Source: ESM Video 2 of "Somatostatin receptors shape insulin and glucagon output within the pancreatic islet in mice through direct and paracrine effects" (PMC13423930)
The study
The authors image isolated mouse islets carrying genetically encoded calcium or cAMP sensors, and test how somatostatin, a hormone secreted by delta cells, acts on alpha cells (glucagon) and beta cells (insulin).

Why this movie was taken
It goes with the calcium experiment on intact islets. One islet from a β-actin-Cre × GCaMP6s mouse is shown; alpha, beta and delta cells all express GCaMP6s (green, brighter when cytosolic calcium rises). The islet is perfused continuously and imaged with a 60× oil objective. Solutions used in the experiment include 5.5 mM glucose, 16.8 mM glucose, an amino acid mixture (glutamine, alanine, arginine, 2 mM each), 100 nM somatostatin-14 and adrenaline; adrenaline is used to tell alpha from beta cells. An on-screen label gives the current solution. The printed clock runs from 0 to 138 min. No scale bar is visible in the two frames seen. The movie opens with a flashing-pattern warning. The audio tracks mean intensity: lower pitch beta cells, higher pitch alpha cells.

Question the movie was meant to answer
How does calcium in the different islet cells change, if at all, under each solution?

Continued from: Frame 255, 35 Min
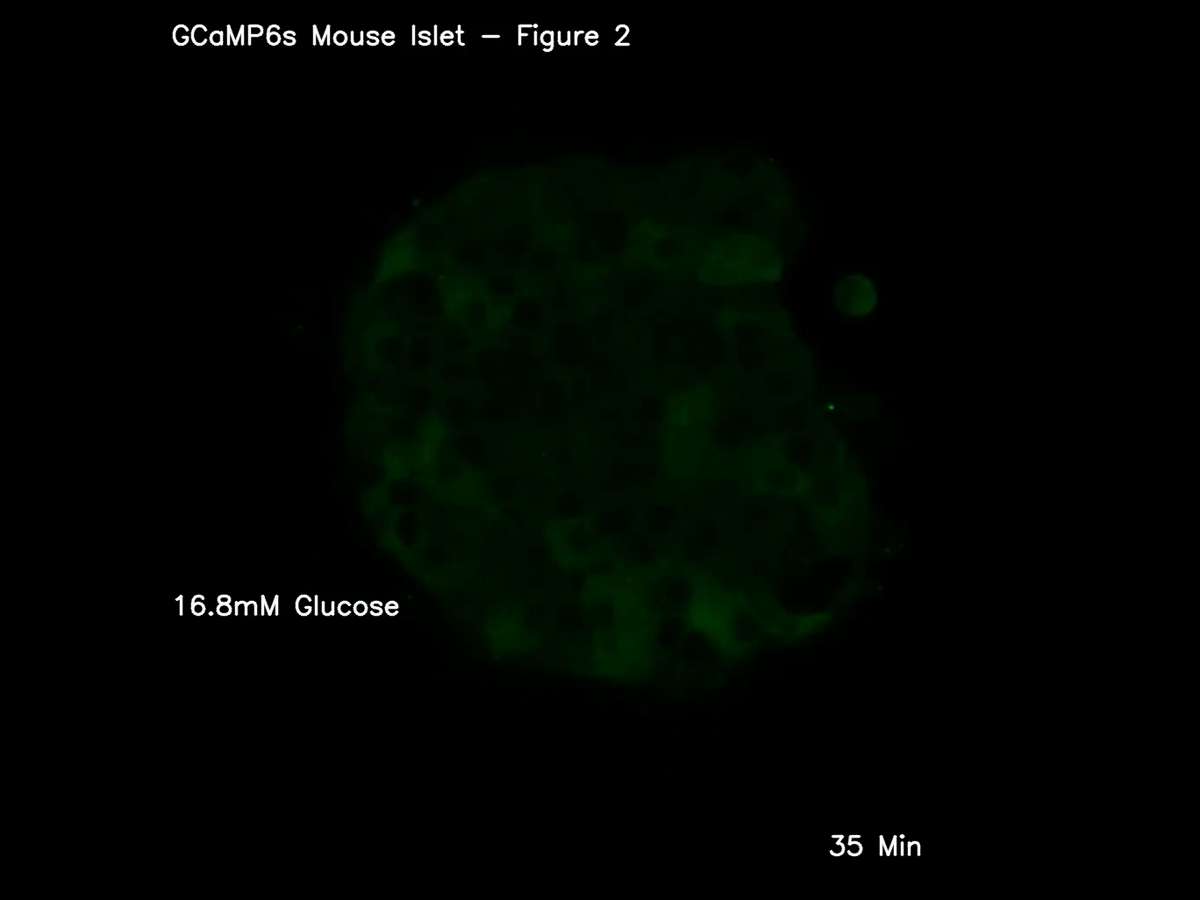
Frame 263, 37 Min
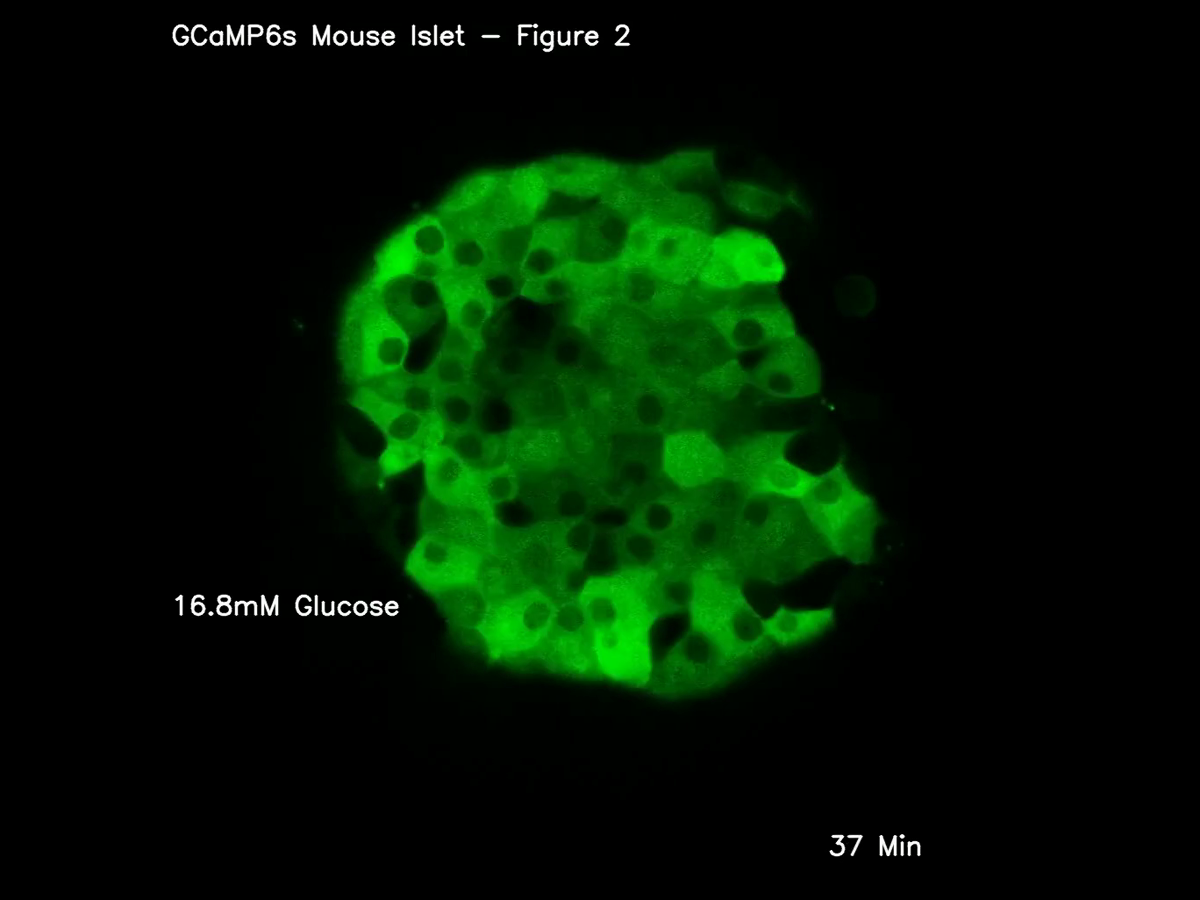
The islet launches another calcium wave in 16.8 mM glucose, climbing from near silence to high GCaMP6s in about two minutes. Peaks near 29, 33 and 37 min now give a cycle of roughly 4 min, slower than the 2–3 min at the start of this phase. The presumed beta cells along much of the rim lead: the core reaches half its rise about 20 s later and remains dimmer at 37. The first glucose response had the same order, but the wave at 33 min had almost none, so the lead varies from cycle to cycle. Rim cells may reach threshold sooner when metabolism closes their KATP channels earlier, and then help depolarise coupled neighbours. Depth may still dim part of the core.

The triangular cell flares late in minute 35, before the main rise, then fades to a dark profile as its neighbours peak. That pattern now recurs, favouring a non-beta cell, possibly an alpha cell restrained by delta- or beta-cell secretion, although its own rhythm could also explain it. The detached round cell dims as the islet rises, so its calcium is evidently not tied to the coupled network.

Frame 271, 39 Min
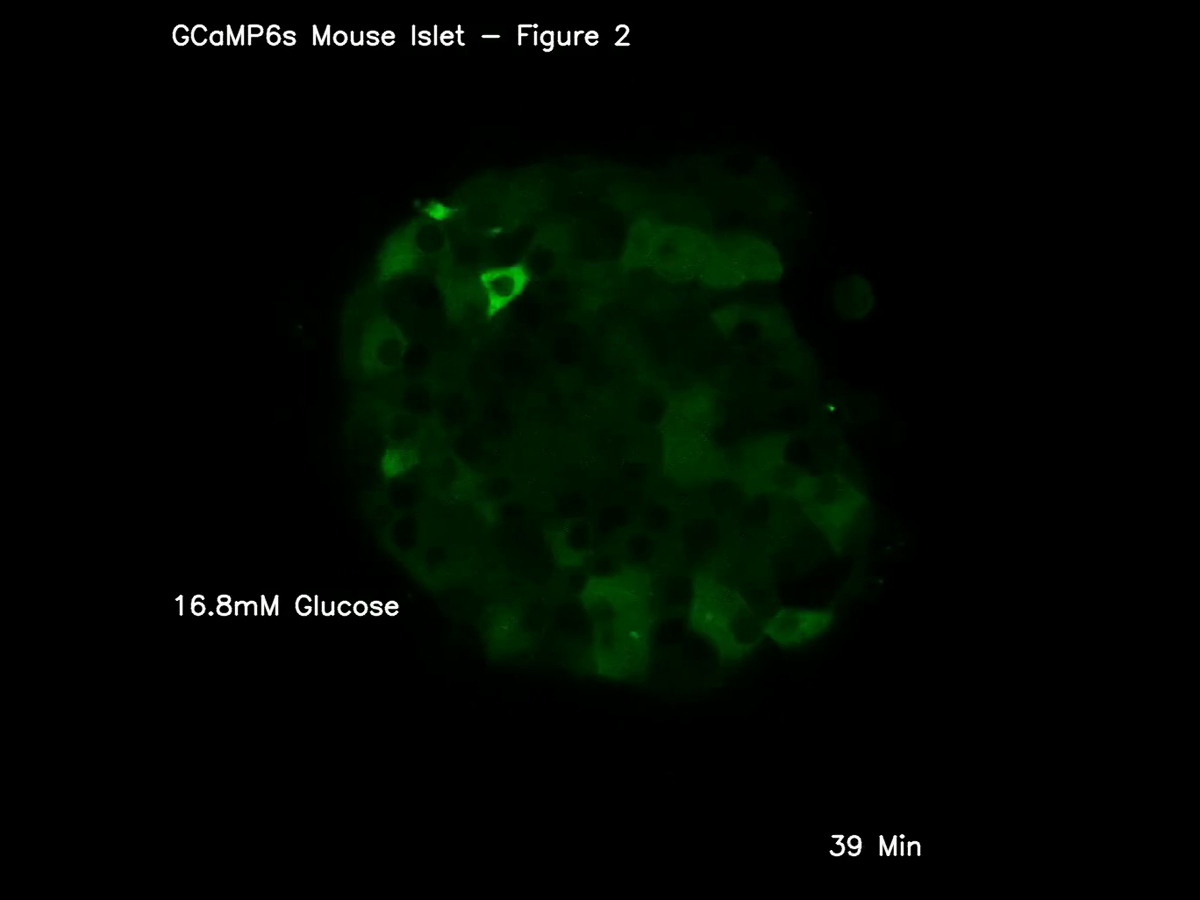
The islet closes another calcium wave in 16.8 mM glucose. Its presumed beta cells stay high into minute 38, with the core filling in slightly after 37, then drop to near silence within about a minute. Troughs near 31, 35 and 39 min strengthen the 4-min cycle. Rim and core fall within a few seconds of each other, although the rim had led the rise. The shared ending suggests that coupled cells repolarise together, probably as KATP and calcium-activated potassium channels regain control. A few cells keep some residual signal, through slower clearance or higher sensor expression.

The triangular cell, hard to distinguish at the peak, flares late in minute 38 while its neighbours are still falling, and remains bright at 39. The small margin spot lights with it again, as does a fragment between them, so they may be parts of one cell with a long process. An alpha cell released from somatostatin or beta-cell inhibition could behave this way. A delta cell would suit the process, but delta cells are electrically coupled to beta cells (PMC5767697) and would be expected to fire with them. A pericyte is another possibility. The detached round cell brightens while the islet is still high, confirming its independence.

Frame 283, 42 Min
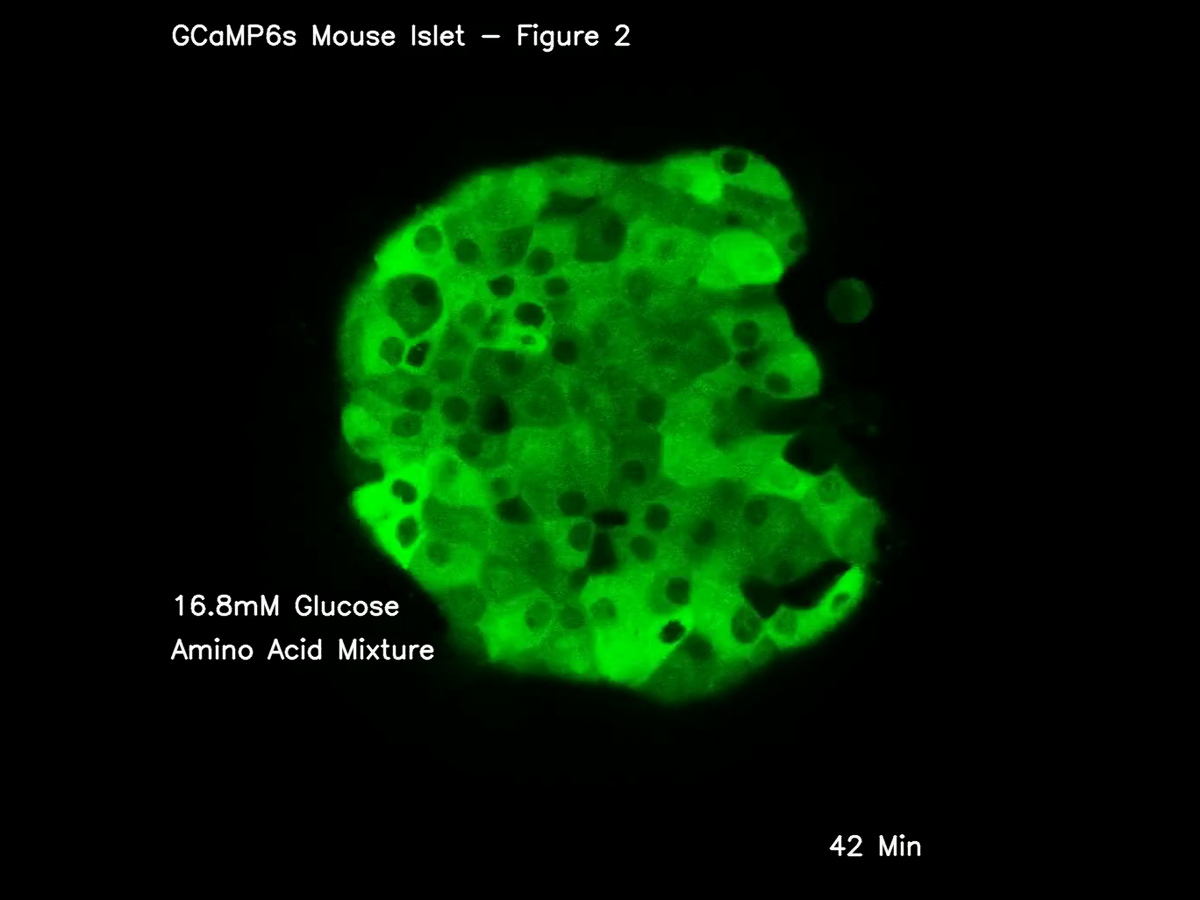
The islet now shows two separate calcium responses. Presumed beta cells begin their next wave late in minute 39, rim and core almost together, before the amino acid label appears at 40. That rise therefore belongs to the glucose rhythm. Between 41 and 42 min beta-cell calcium climbs above any of the recent glucose waves, with core signal up by about half, so amino acids probably add to the drive.

A second population joins in the same step. Several profiles that stayed dark through the beta-cell wave become intensely bright: a cluster on the lower flank of the rim, cells of an upper lobe, one at the opposite lower edge, and small interior cells. Many of the dark profiles were thus sensor-expressing cells with low calcium, though some spaces remain dark. Their mantle bias and timing suggest alpha cells, with adrenaline still to test this. Arginine carries positive charge inward and alanine enters with sodium, so both can depolarise cells and open voltage-gated calcium channels, even in high glucose. The triangular cell fades during minute 40 and is a dark profile at 42 while cells beside it light up, so it does not behave like this population. The detached round cell brightens too, so direct stimulation is plausible.

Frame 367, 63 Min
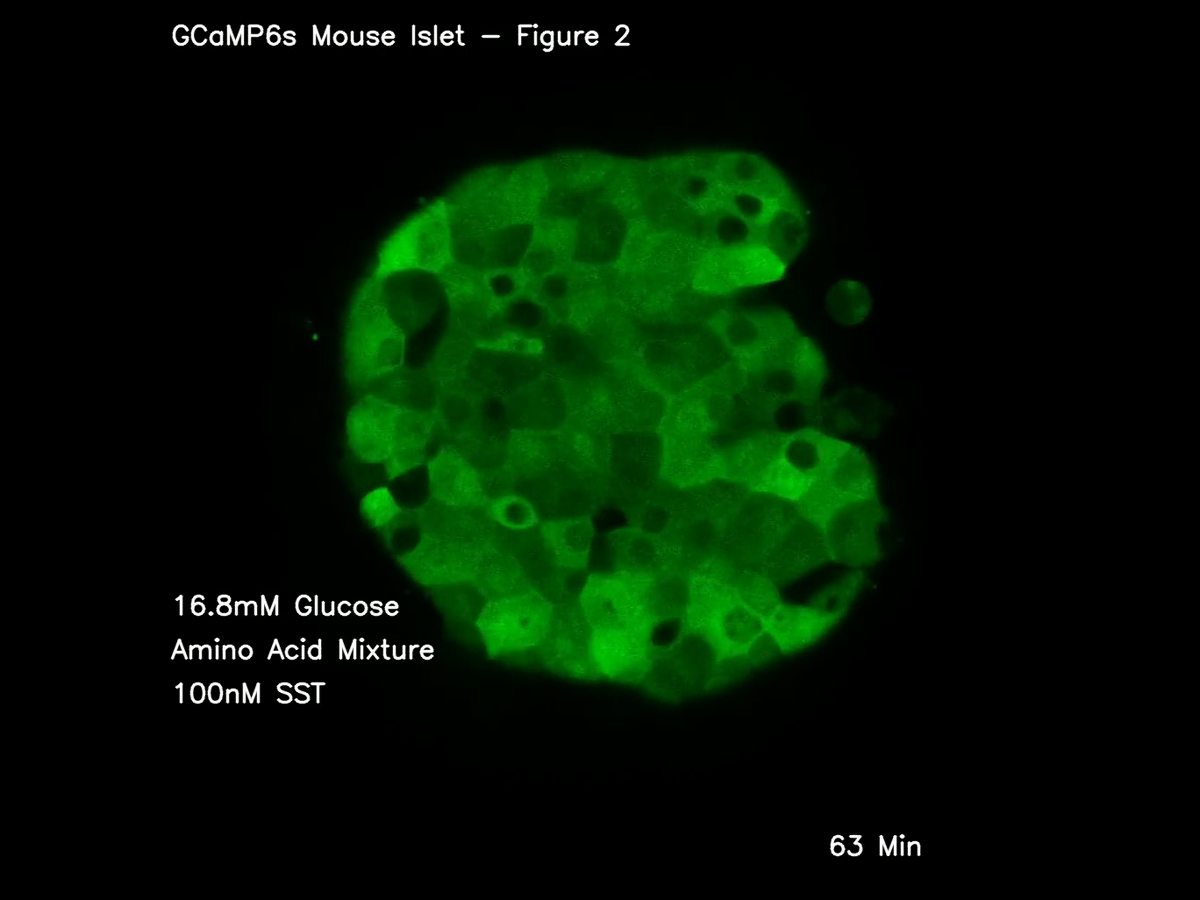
The islet's presumed beta cells settle into a sustained calcium level in glucose plus amino acids, instead of dropping to near silence every few minutes as in glucose alone. GCaMP6s is high at 43–45 min, then declines slowly and smoothly by about a third up to 63 min, with no trough in between. Depolarising amino acid uptake probably keeps voltage-gated calcium entry going, though very fast oscillations could be missed and bleaching could add to the decline.

The amino-acid-responsive, probably alpha, cells move from joint activation to independent pulses. In the lower-flank cluster, one cell stays bright while its neighbours go dark, one of which re-fires at 56 min. A triangular profile in the lower interior, beside a dark space, lights at 44, is dark again by 49 and relights near 54, so some of this population responds late. The process-bearing cell that flared between glucose waves stays dark throughout.

Somatostatin appears on the label at 62 min. Beta-cell calcium has not collapsed, and a ring-shaped interior cell is bright again after dimming a minute or so earlier. The dark flank cells were already dark, so the hormone cannot be credited; exposure is also still short.

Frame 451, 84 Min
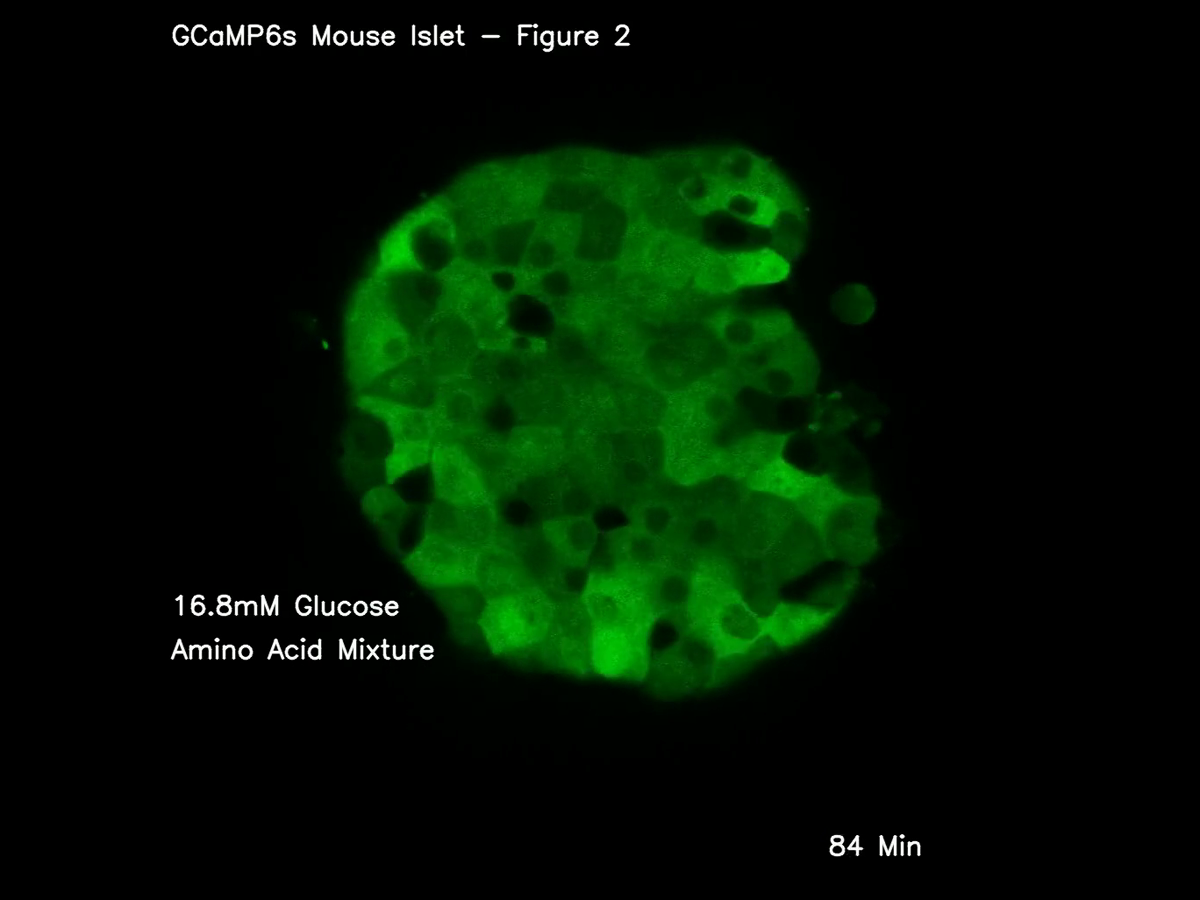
Somatostatin now separates the two populations. By about two minutes after it appears on the label, most of the independently pulsing, probably alpha, cells are dark, including the flank cluster, the left-flank margin cells and most of the upper lobe. Across seventeen of these cells, signal relative to the islet falls by about 40% between 63 and 65 min. It recovers within about a minute of the hormone leaving the label at 72 min, when flank, margin, lower-rim and upper-lobe cells flare again. The prompt return argues against damage. Gi-coupled receptors opening GIRK channels could hyperpolarise alpha cells and stop voltage-gated calcium entry; in healthy mouse islets at low glucose, somatostatin likewise suppressed alpha-cell calcium oscillations (PMC7322681).

Presumed beta cells dim only about 15%, much of it a continuation of their slow decline, perhaps because glucose and amino acid drive outweighs the brake. Insulin release could still fall through lower cAMP.

The silencing is partial. Single cells break through in the hormone: upper-lobe cells at 67–69 min, an elongated cell near the margin at 70 and the ring-shaped interior cell at 71. The detached cell stays bright. Some flank cells are dark again at 84 min without somatostatin, so spontaneous gaps still limit the case for any one cell.

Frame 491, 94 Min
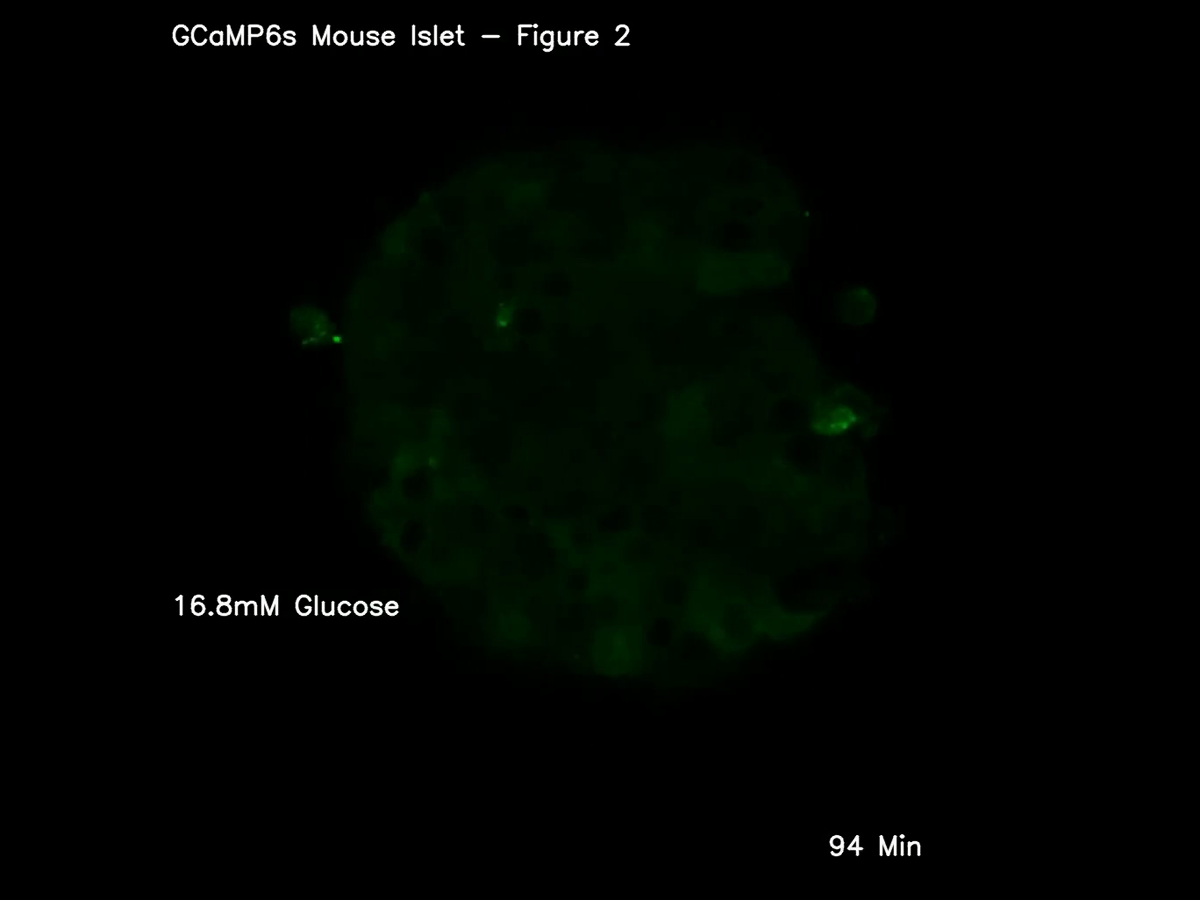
The islet's presumed beta cells lose their sustained calcium entry once amino acids are withdrawn, although glucose stays at 16.8 mM. They still hold moderate calcium at 92 min, when the label changes, then fall together to near silence by 94. A delay for washout fits, and faint nuclei remain in place, so focus loss is unlikely. Amino acid uptake was probably holding the membrane depolarised. Without it, KATP or calcium-activated potassium current can win, perhaps helped by sodium pumping after alanine entry. Glucose-only troughs looked similar, so resumed waves would be the test.

Before the fall, probable alpha cells pulsed independently: a ring-shaped cell near the lower rim flared at 86 min, and an upper interior ring-shaped cell lit near 87–88 and again near 90–91, with dark intervals between. Such spontaneous gaps are part of their normal activity in amino acids. By 94 these cells are dim too.

The triangular process-bearing cell, dark throughout the amino acid period, flares at 93 min as the beta cells fall. Its process now extends from the interior almost to the margin. This again links its activity to beta-cell decline rather than to amino acids. Granular spots at its inner end and outside the islet persist and may be partly autofluorescent.

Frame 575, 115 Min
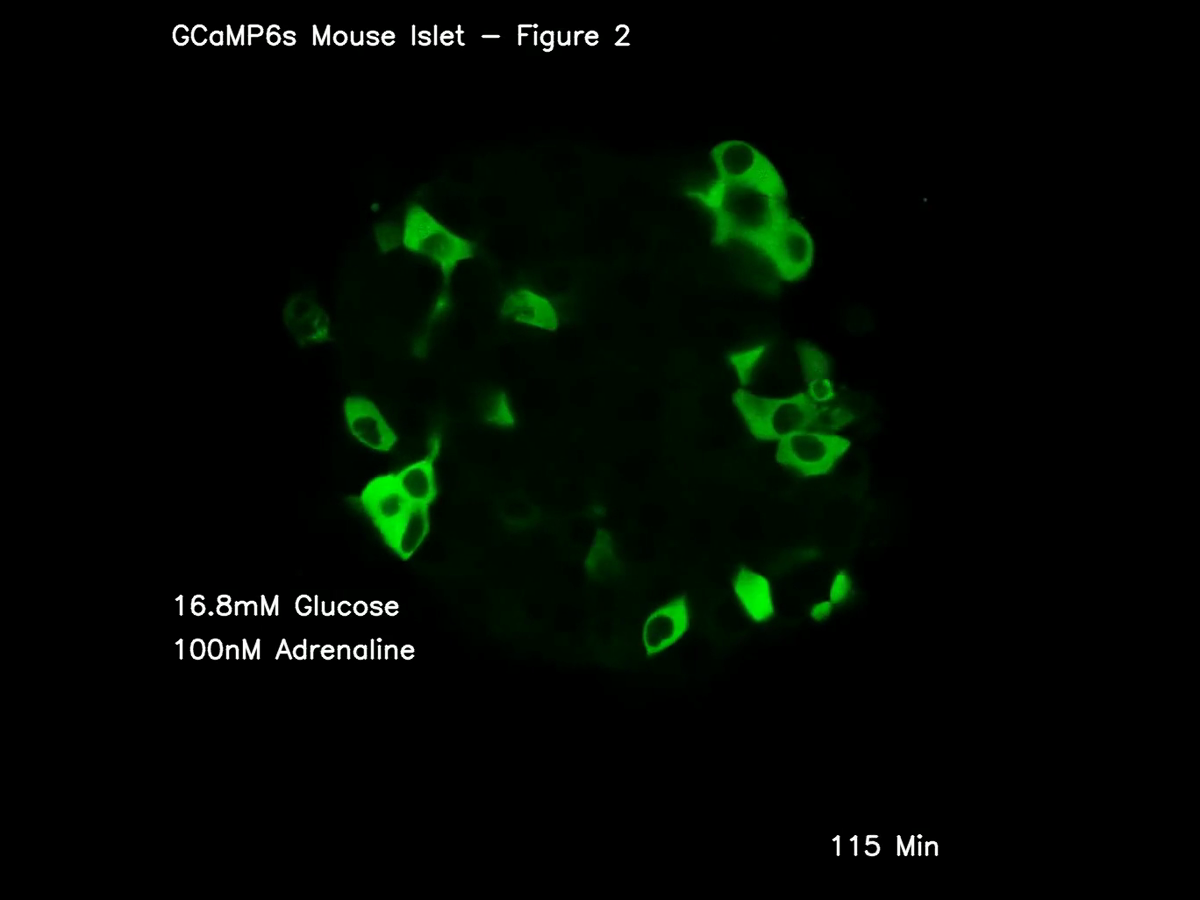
The islet splits by cell type under adrenaline. Cells that were dark holes through the glucose waves, including a flank cell and much of the upper lobe, are now brightly filled by GCaMP6s. They match the mantle-biased amino-acid responders, with the lower-flank cluster among them, so alpha identity is well supported. In mouse alpha cells, adrenaline acts through β- and α1-adrenoceptors, raising cAMP, releasing stored calcium and promoting L-type channel entry, which favours glucagon release.

Presumed beta cells are near silent despite 16.8 mM glucose. They had resumed slower, smaller waves, active at about 96–100 and 103–108 min. A third began at 111 and collapsed within a minute, just as the lower-flank cluster lit at 112, half a minute before the label changed. That abrupt cut argues for adrenaline, whose α2-adrenoceptors couple to Gi and can open potassium channels and hyperpolarise beta cells.

The triangular process-bearing cell lights only faintly and briefly at 113, while two cells touching it respond strongly, so it is probably not an alpha cell. The detached round cell, bright from 106, began fading before adrenaline and is nearly dark at 115, also arguing against an alpha cell.

